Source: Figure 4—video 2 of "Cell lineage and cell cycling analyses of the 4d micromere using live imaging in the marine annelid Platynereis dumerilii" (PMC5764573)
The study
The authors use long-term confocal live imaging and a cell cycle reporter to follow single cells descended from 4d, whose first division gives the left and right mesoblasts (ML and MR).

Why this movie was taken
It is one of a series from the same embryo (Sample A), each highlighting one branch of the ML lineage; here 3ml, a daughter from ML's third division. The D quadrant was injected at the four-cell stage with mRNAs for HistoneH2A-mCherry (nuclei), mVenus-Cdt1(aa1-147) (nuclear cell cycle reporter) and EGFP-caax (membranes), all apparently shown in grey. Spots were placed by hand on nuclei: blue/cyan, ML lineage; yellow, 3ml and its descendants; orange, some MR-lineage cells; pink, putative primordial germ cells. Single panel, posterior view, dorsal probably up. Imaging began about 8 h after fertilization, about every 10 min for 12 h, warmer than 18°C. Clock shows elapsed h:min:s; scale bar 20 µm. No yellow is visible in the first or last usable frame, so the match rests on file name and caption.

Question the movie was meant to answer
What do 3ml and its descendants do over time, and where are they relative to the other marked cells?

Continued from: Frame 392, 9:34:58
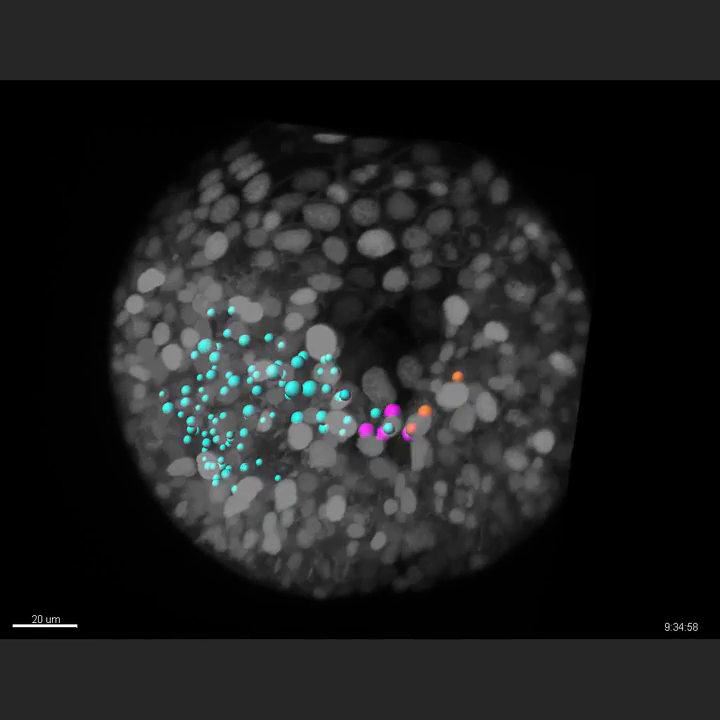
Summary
In the 4d lineage, ML behaves like a stem cell, building the left mesoderm through repeated, often unequal divisions. At 0:00 it already lies near tiny putative germ cell precursors. It then gives 3ml by 0:10, 4ml by 0:42, 5ml by 1:11, 6ml by 1:52 and 7ml by 2:21, a birth every 30 to 40 minutes. At about 3:10, roughly 50 minutes later, it splits into a large cell, 8ml, and a small one, 8ML. Companion traces of this embryo show that the small cell is the continuing ML line, and other work assigns it to the mesodermal posterior growth zone [PMC8477482]. 8ml then divides about every 40 minutes until at least 5:20, whereas 8ML waits until 6:42, and its line next divides by about 9:20. The daughters' own divisions take the marked clone from one cell to about 12 at 3:50, 26 at 5:20, 50 at 7:21 and 75 by 9:11. Smaller markers suggest cleavage without much growth, and the clone spreads into an arc, probably the left mesodermal band.

3ml waits about four hours before dividing between 4:14 and 4:22, and 4ml divides in the same interval. The four germ cell precursors gain no marked daughters and stay near the midline, while the less completely tracked MR lineage expands beside them. Presumed 4D begins mitosis near 2:03, and presumed ectoderm divides out of step throughout. Marker counts are projected minimums, and marker size is only weak evidence of cell size.

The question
The movie answers most of this. 3ml begins near the midline, between the left and right germ cell precursors and close to presumed 4D. It remains single until 4:14, becomes two by 4:22 and three by 6:13, when the larger-marked daughter divides. The small daughter is no longer marked from 6:33, in posterior or side view. One of the remaining two divides by 7:50, about 100 minutes after its birth, so at least four cells were made although no more than three are marked together. Its descendants leave the germ cell precursors: the nearest projected separation is about 9 µm at 3:01 and 24 µm at 7:21, and a side view shows they also lie more anterior, so the true distance is greater. They occupy the ventral edge of ML's clone beside 4ml and 5ml descendants, away from MR. Both remaining markers disappear between 9:23 and 9:34 in both views, so tracking ends and final fate is unresolved. Neither migration mechanism nor cell cycle phase is shown.

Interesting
1. 3ml's and 4ml's first cycles last about four hours, yet 3ml's larger-marked daughter divides after 110 minutes and one of that cell's daughters after about 100. Unequal inheritance or release from a long interphase could explain this. I am confident in the timing but not the cause. Separate Cdt1 and S-phase channels, with measured cell volumes, could locate the delay.

2. 3ml, the first of these daughters, ends up at the clone's ventral edge with 4ml and 5ml close by, 6ml farther out on the flank and 8ML at the midline, so birth order may help set position. Confidence is low, because neighbour movements or embryo rotation could contribute. Three-dimensional tracking relative to fixed landmarks, comparing several ml branches across embryos, would test this; local actomyosin inhibition could then probe active migration.

3. The ML cells that sit among the undivided germ cell precursors at 9:11 and 9:34 descend from 8ML, so germline candidates and presumed posterior growth zone founders, both slow or silent in the cycle, share one midline cluster. In larvae the two are distinct populations, with the germ cells anterior to the growth zone [PMC3348064]. Whether either influences the other here is a guess; proximity in projection is clear, contact is not. Optical sections would test contact; ablating 8ML while following Vasa or Nanos expression and precursor position would test function.

